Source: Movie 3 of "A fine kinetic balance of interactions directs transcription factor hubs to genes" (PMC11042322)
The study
The authors use light-sheet imaging of live early Drosophila embryos, single-molecule tracking and genomics to ask how Zelda, a transcription factor that forms local accumulations (hubs) in nuclei, reaches its target genes. They compare normal Zelda with mutant forms.

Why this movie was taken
It is an example of the fast single-molecule data for the normal protein. Zelda is tagged at its endogenous gene with mEos3.2, a photoswitchable fluorescent protein. A 405 nm laser stays on to switch a few molecules at a time and a 561 nm laser excites them, so bright spots are detections of tagged Zelda. There is one greyscale panel; nuclei are not marked or labelled. Exposure is 10 ms per frame; the printed clock runs from 0.00 to 2.00 s over 201 frames. Scale bar 2 µm. The exact nuclear cycle is not stated for this movie, and the frames carry no genotype label; that comes from the caption.

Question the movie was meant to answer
How do individual Zelda molecules move on a timescale of tens of milliseconds?

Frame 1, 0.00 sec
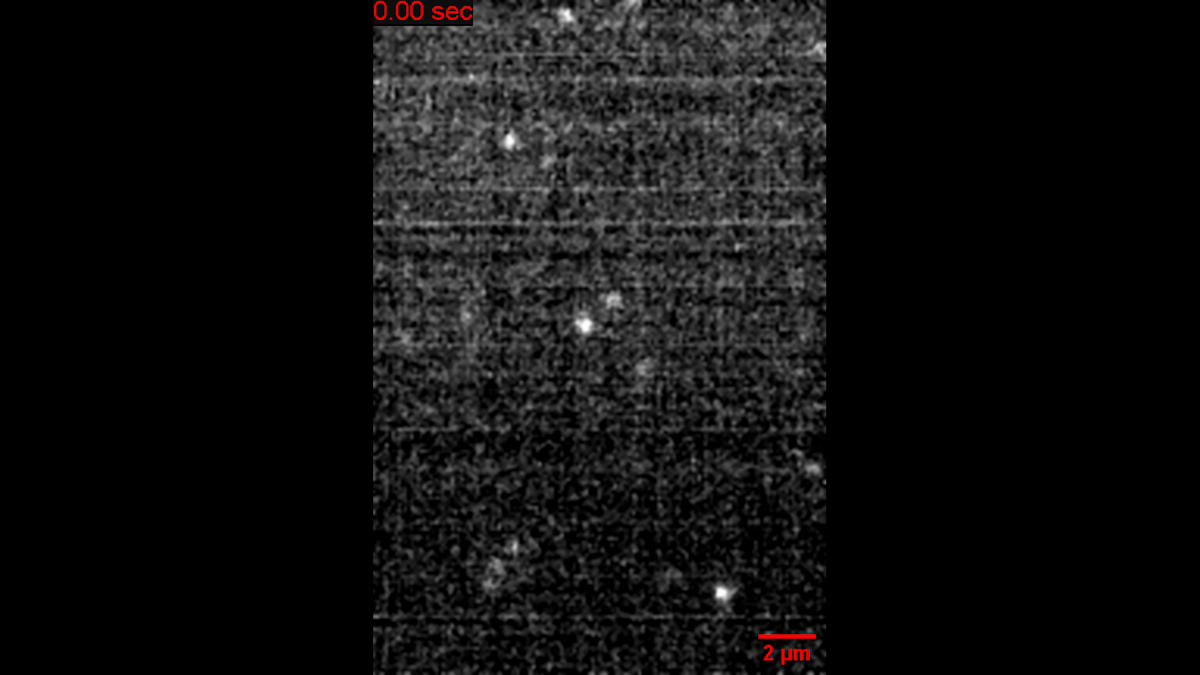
Zelda is the pioneer transcription factor that helps awaken the fly genome. In the early embryo, nuclei share one cytoplasm and divide every several minutes, so Zelda must find its DNA motifs quickly, open the chromatin there and help other activators bind. Earlier work in fly embryos shows that it concentrates in short-lived nuclear hubs and that its stably bound molecules stay on chromatin for about 5 to 6 s (PMC6307861), longer than this whole movie; other molecules diffuse or bind only fleetingly. This experiment follows that search molecule by molecule: the 405 nm light converts a few Zelda-mEos3.2 proteins at a time, and most of the Zelda pool stays unseen, so an empty region does not mean Zelda is absent.

At the start, only a handful of Zelda molecules stand out, micrometres apart, across a field about 16 by 23 µm that probably spans several unmarked nuclei. The brightest form compact spots, meaning they moved little during the 10 ms exposure, as expected for chromatin-bound or slow protein. Others are fainter and more spread, including one about 1.3 µm from a bright spot; these may be diffusing during the exposure or lie out of focus. A single frame cannot separate those possibilities, nor show whether a spot sits in a hub. How long each spot persists in place will be the test.

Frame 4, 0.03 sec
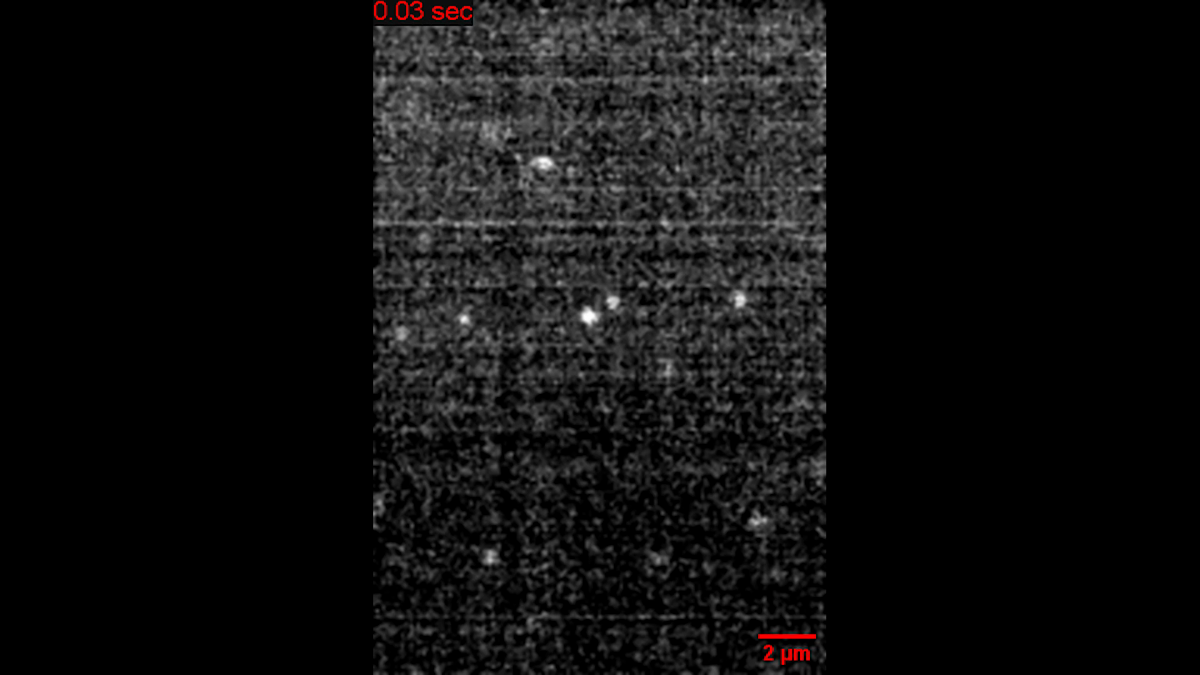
Zelda now separates into molecules that stay put and molecules that do not, as expected if it alternates between chromatin contact and searching. In the close pair, the fainter molecule holds its place within about 0.1 µm for all 30 ms and sharpens. Its brighter partner stays nearly still until the last 10 ms, then shifts about 0.4 µm, perhaps release from a brief contact, although a second molecule lighting up nearby would look similar. The faint molecule nearer the top of the field also persists and brightens, so low brightness was a poor clue to fast motion.

Another Zelda appears within 10 ms and drifts about half a micrometre over the next 20 ms, while a smear near the pair, up to 1 µm long, probably marks faster diffusion. Two of the brightest initial molecules vanish within one exposure, through bleaching, blinking or leaving focus; this does not measure unbinding. Thirty milliseconds suggests slow, probably bound protein but cannot establish binding lifetime.

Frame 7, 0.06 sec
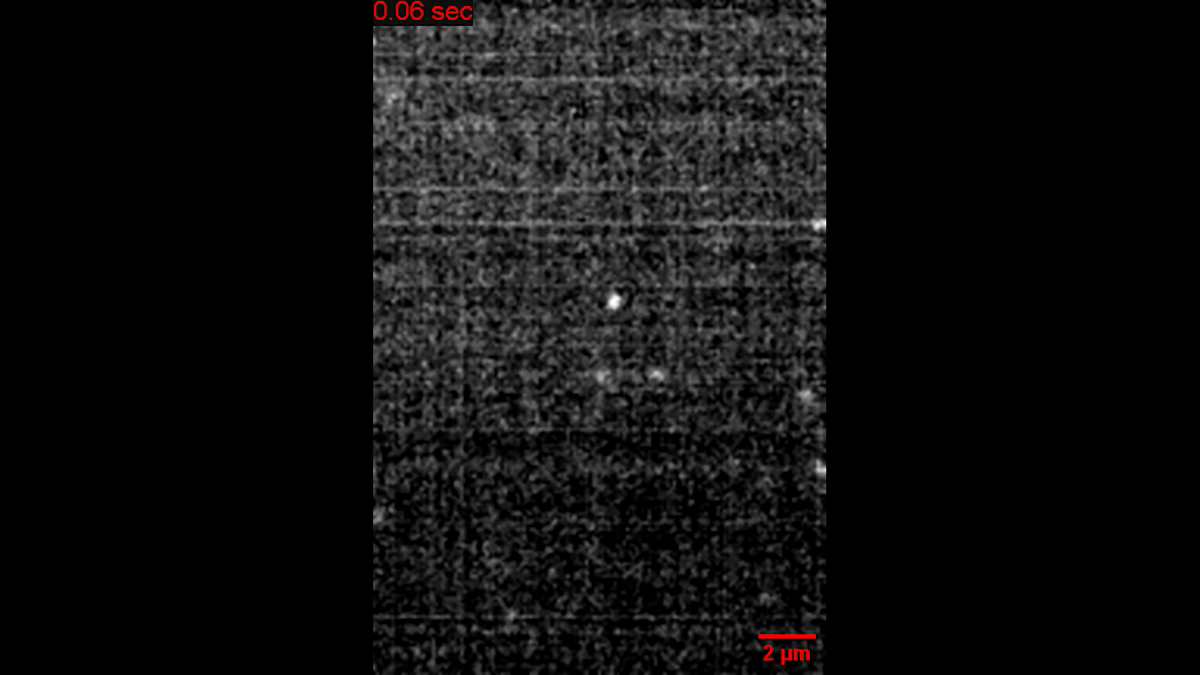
Zelda's two behaviours now separate within a single close pair. One partner has stayed within about 0.1 µm of its starting point for all 60 ms. A freely diffusing transcription factor would usually move several tenths of a micrometre in just 10 ms, so this molecule is probably riding on chromatin, though nothing here shows whether it occupies a motif or a hub.

The other moves about 0.6 µm in 10 ms, then only about 0.2 µm, dims and is lost. These successive steps favour release and renewed searching over a second molecule lighting up, without excluding it. Farther left, one Zelda shifts about 0.4 µm and then pauses for at least two exposures, perhaps a brief chromatin contact. Its neighbour stays still until both vanish together, more likely blinking, bleaching or loss of focus than simultaneous unbinding.

Two newly detected molecules below the pair, almost 2 µm apart, hold position over two exposures, too briefly to call them bound.

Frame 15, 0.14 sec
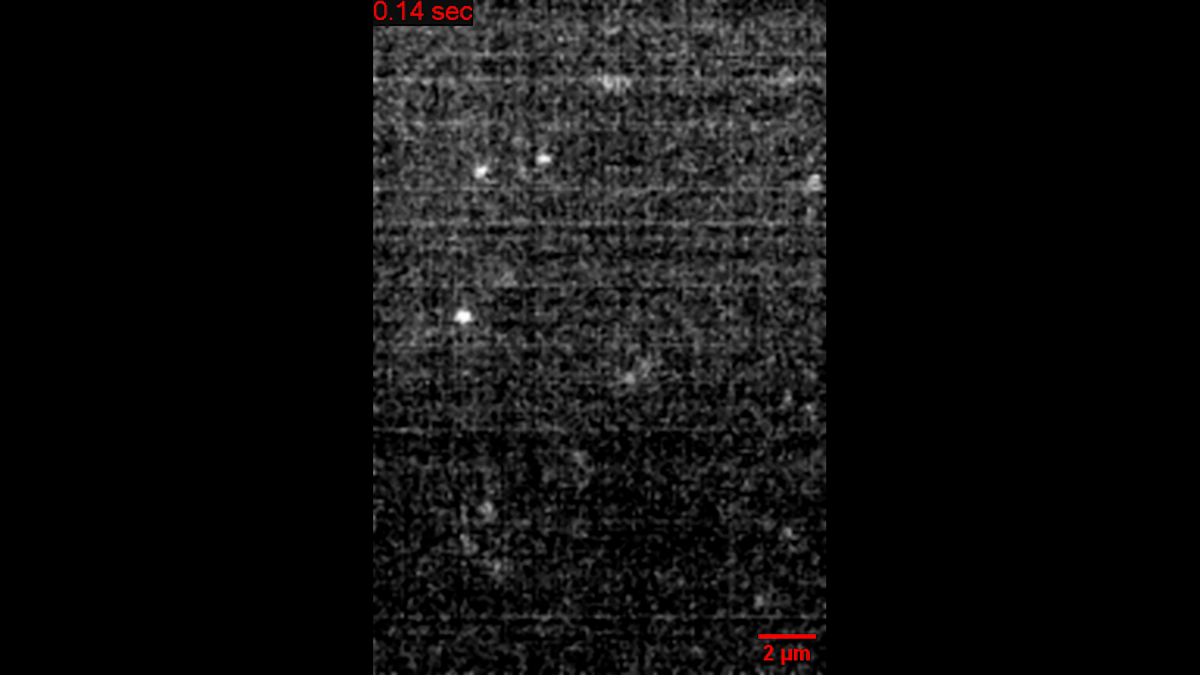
Zelda is still dividing its time between holding and searching, and some molecules that had vanished seem to return to the same place. In the upper left, two Zelda signals reappear at 0.11 s within about 0.1 µm of where molecules were last seen, at 0.05 s for the lower and 0.03 s for the upper, and each then holds within about 0.15 µm for 30 ms. A slow or chromatin-bound Zelda whose tag blinked would explain each return, since single mEos3.2 molecules commonly go dark and recover several times (PMC7536177), although a second molecule arriving at the same spot is possible. A third lights up at 0.14 s, about 2 µm from the upper one.

The long-lived partner of the close pair dims in place by 0.07 s and is then lost without a visible step away. That suggests bleaching, blinking or loss of focus, so its 70 ms is only a minimum residence. Of the two molecules below it, one is replaced within 10 ms by a spot about 0.75 µm away, probably the same Zelda diffusing; the other stays as a diffuse patch.

Near the right edge, a Zelda drifts about 0.6 µm by 0.09 s, then a spot recurs within about 0.2 µm until 0.14 s, as expected if a searching molecule met chromatin. The faintest persistent Zelda, farther below, shifts only about 0.3 µm over 80 ms.

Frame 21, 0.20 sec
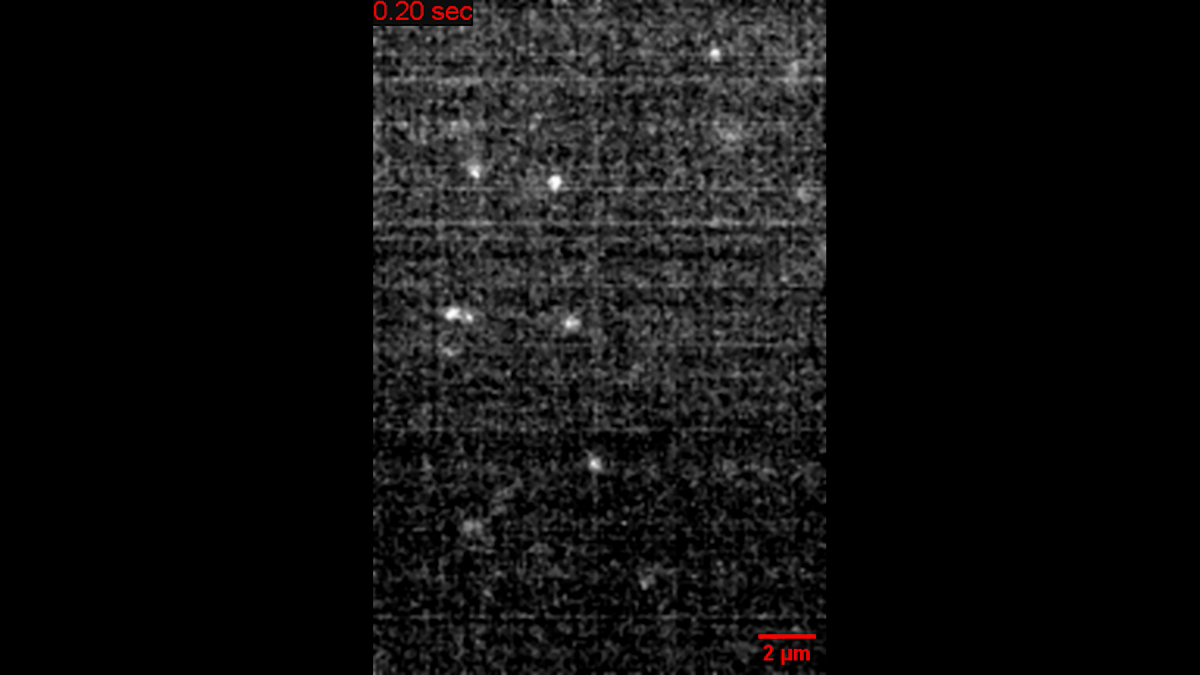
Zelda's visible molecules now span a range from nearly fixed to steadily roaming, and a short pause proves a poor guide to binding. I called the upper of the two returning upper-left molecules a possible bound one, but it now roams most, alternating steps of about 0.6 µm with shorter ones, covering about 1 µm and ending almost 1 µm away. The molecule that had just appeared beside it takes 0.1 to 0.4 µm steps over a span of about 0.7 µm, also too much for chromatin motion alone. Both remain compact, so they may be searching with brief, weak contacts.

The lower molecule, by contrast, holds within about 0.15 µm until 0.19 s, roughly 80 ms in all, as expected for chromatin binding. At 0.20 s two spots about 0.5 µm apart replace it: either it has moved as another lit up, or a second Zelda has arrived.

Farther below, another Zelda holds within about 0.15 µm for 50 ms while its brightness rises and falls, so dimming need not mean release.

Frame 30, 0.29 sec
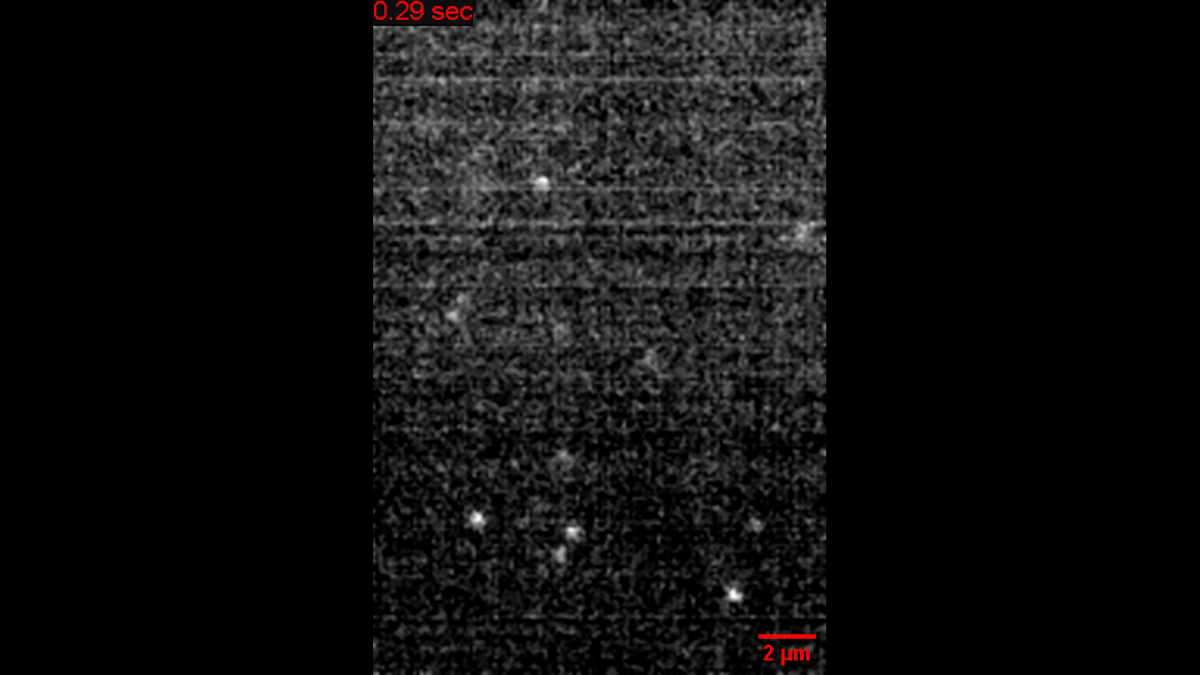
Zelda changes mobility even within one molecule's visible life, as expected if search alternates with chromatin contact. The upper-left molecule that roamed most has become confined, shifting only about 0.5 µm between 0.20 and 0.29 s, while the one beside it wanders within about 0.4 µm until it disappears after 0.27 s. A faint spot about 1 µm from the first at 0.23 s could be a brief excursion or another Zelda.

The most persistent Zelda signal is on the left, visible in every exposure since 0.11 s. After the double spot of 0.20 s it is single again and stays within about 0.15 µm of its earlier place until 0.25 s, then lies about 0.35 µm away from 0.26 s and holds there within about 0.1 µm to 0.29 s. One Zelda may have made a short hop between contacts, or two neighbours may be blinking; this does not establish a hub.

Other candidates for chromatin-bound Zelda are one near the top of the field, within about 0.2 µm from 0.20 to 0.26 s, and one at lower left, within about 0.1 µm to 0.25 s before it shifts about 0.3 µm.

Near the bottom, another probably moves 0.75 µm in 20 ms, then pauses.

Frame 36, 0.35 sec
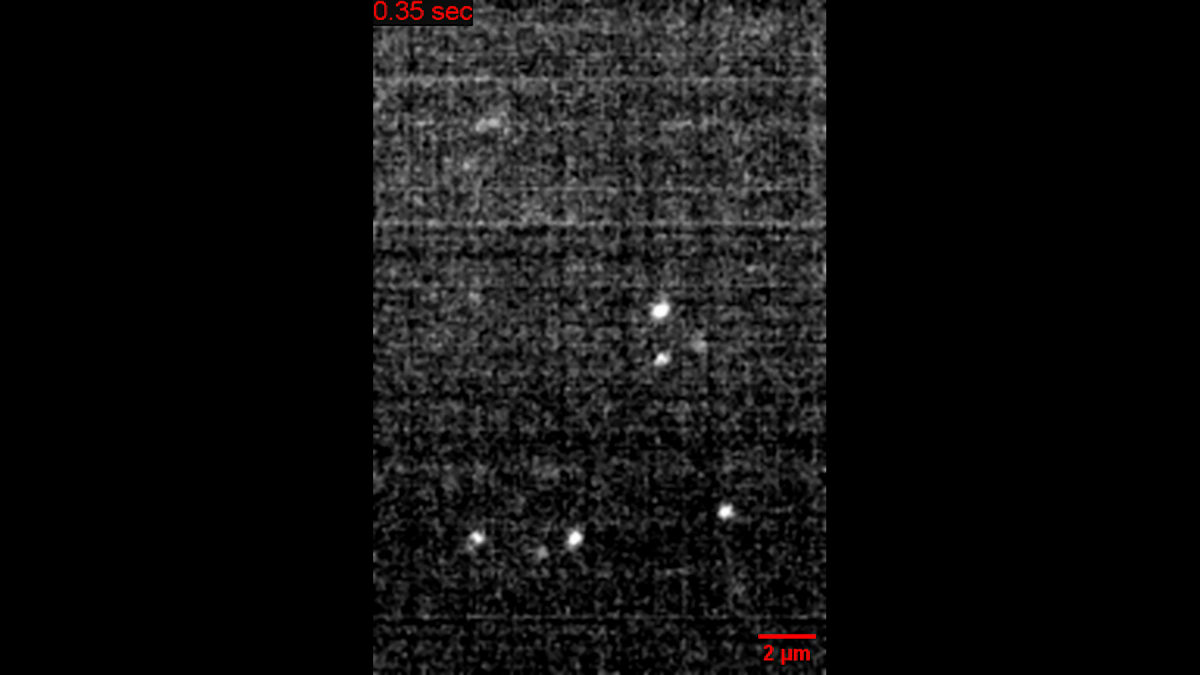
Zelda's bound and searching states now sit side by side. In the upper left, one molecule probably diffuses freely: from 0.32 to 0.35 s it moves about 0.5 to 0.8 µm per exposure and ends smeared over roughly 1 µm. Less than 2 µm below its starting point, another holds within about 0.1 µm from 0.29 to 0.33 s, as chromatin-bound Zelda would. A faint spot about 0.7 µm away at 0.34 s could be its release, or another molecule.

A central pair shows that this motion belongs to each molecule. One stays within about 0.3 µm from 0.30 s, while its neighbour wanders, about 0.8 µm net, taking their separation from 1.3 to 1.0 and then 1.7 µm. Drift of a whole nucleus would have carried both together.

The lower-left molecule I favoured as bound now creeps about 0.7 µm in 60 ms, so if it is one molecule, it is slow rather than fixed. The one to its right shifts only about 0.2 µm overall, despite nearly fading at 0.32 s, making it the better candidate for binding.

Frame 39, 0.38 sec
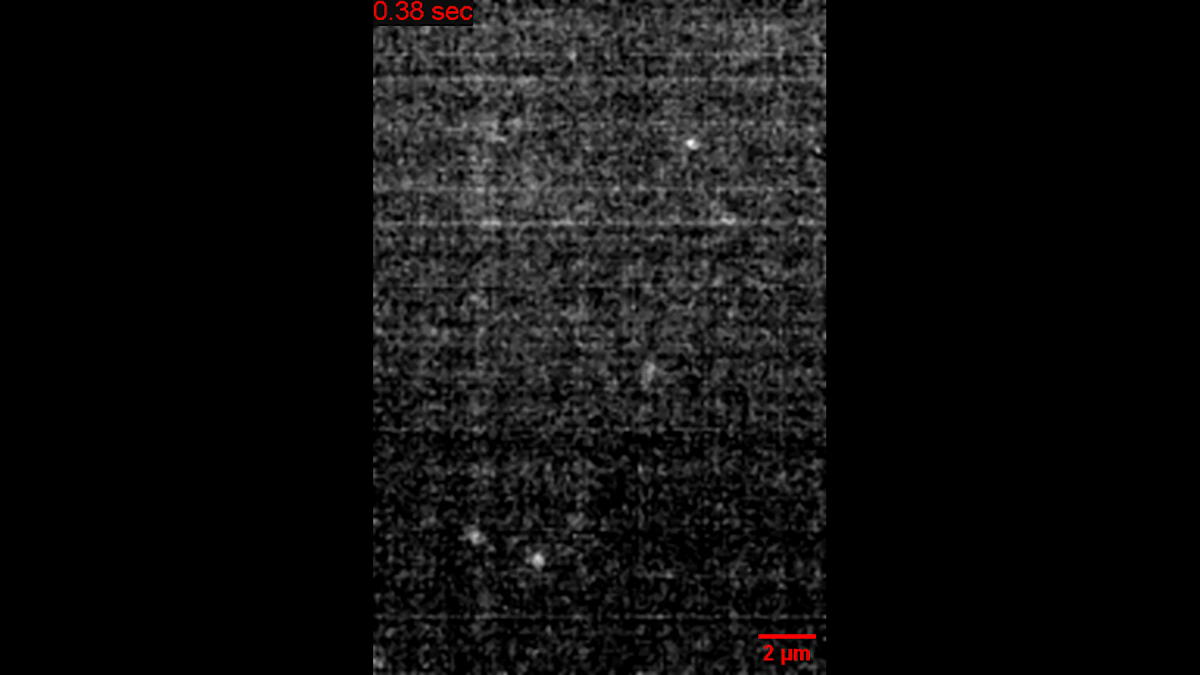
Zelda's mobility looks less fixed per molecule than I judged: the lower-left molecule that had been creeping now holds within about 0.1 µm for 30 ms, as if it had met chromatin. I called its neighbour to the right the better binding candidate, but that molecule shifts 0.1 to 0.3 µm per exposure, about 0.6 µm in all, and fades, which weakens that reading. A third Zelda between them brightens, moves about 0.3 µm, then stays within 0.1 µm. Such different motions within 4 µm argue against shared nuclear drift.

In the central pair, the upper molecule barely moves through 0.36 s and is gone at 0.37 s, so bleaching, blinking or loss of focus is likely, although a fast escape is possible. The lower one spreads into a smear nearly 1 µm long and reappears faintly about 0.6 µm away, probably the same Zelda released into faster diffusion.

A compact new molecule at upper right, seen for one exposure, is still unclassifiable.

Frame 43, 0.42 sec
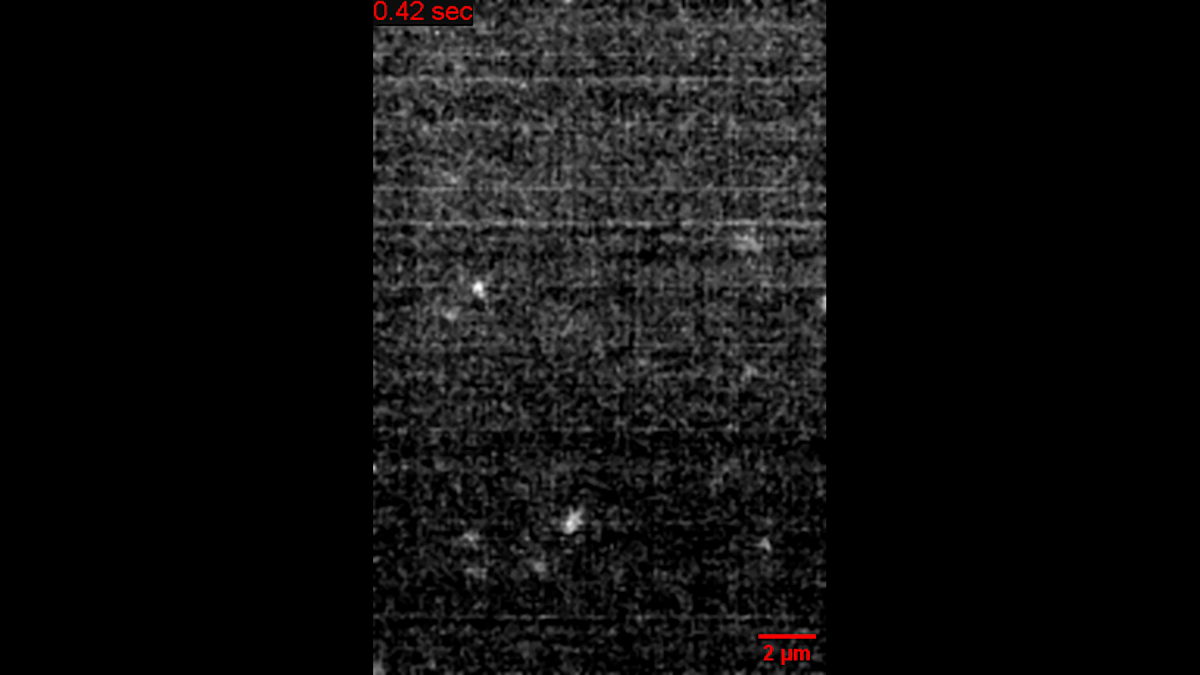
Three Zelda molecules within about 2 µm on the left show both states side by side. The upper holds within about 0.15 µm from 0.39 to 0.42 s, as expected if it rides on chromatin. A fainter one, 1.3 µm away and brightest at 0.41 s, lies within about 0.15 µm of where the long-lived left-hand signal was last seen near 0.30 s, so that Zelda may have gone dark in place for about 100 ms and recovered; another molecule reaching the same site would look alike. The third barely moves, then steps about 0.5 µm and vanishes, perhaps released into faster search, though bleaching or blinking could end it too. Their spacing is wide for a single hub, and simultaneous appearance may be chance.

At lower left, the Zelda that had stopped creeping stays within about 0.3 µm, extending its slow phase to roughly 70 ms. Its neighbour spreads into patches about 1 µm across at 0.40 s, then is compact at nearly its old position: a brief excursion, or another molecule passing.

I took fading as weakening the binding case for the Zelda to their right, but a bright, elongated signal within about 0.2 µm of its last position at 0.42 s makes blinking or a focus change plausible, unless a second Zelda arrived.

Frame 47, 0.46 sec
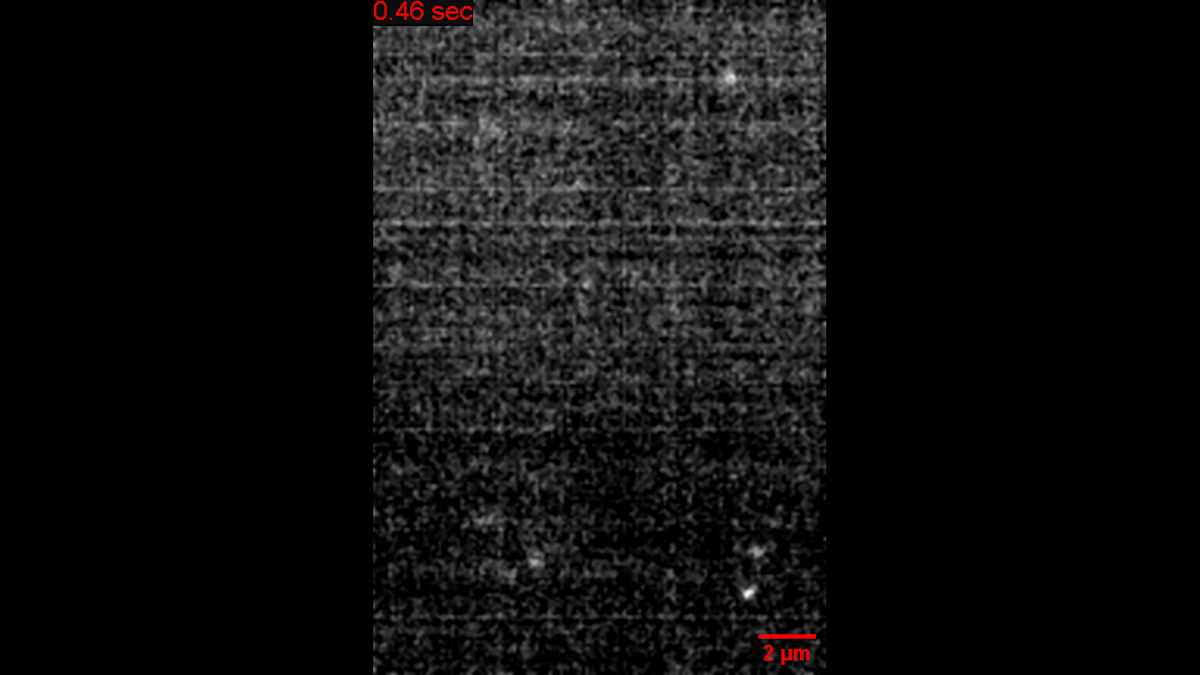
Zelda's slow fraction is still visible, but several molecules are lost. On the left, the two most confined molecules stay within about 0.25 µm through 0.44 s, one for roughly 50 ms. The lower is at its brightest when last seen, and both are gone one exposure later. No compact spot appears nearby, so bleaching, blinking or loss of focus is likelier than paired unbinding, though fast escape could blur a molecule beyond detection.

At lower left, one Zelda stays within about 0.25 µm for 40 ms, as expected for chromatin-bound protein. Its neighbour, 2 to 3 µm away, creeps 0.2 to 0.5 µm per exposure, nearly 1 µm by 0.45 s, and spreads faintly. The bright, elongated signal becomes compact, shifts about 0.35 µm and disappears, leaving its identity unresolved.

At lower right, a newly detected Zelda and an older one each move only about 0.3 µm over 30 ms, probably slow or bound. At the right edge, another moves inward about 0.6 µm in 20 ms before vanishing, probably searching; so short a run need not mean directed transport.

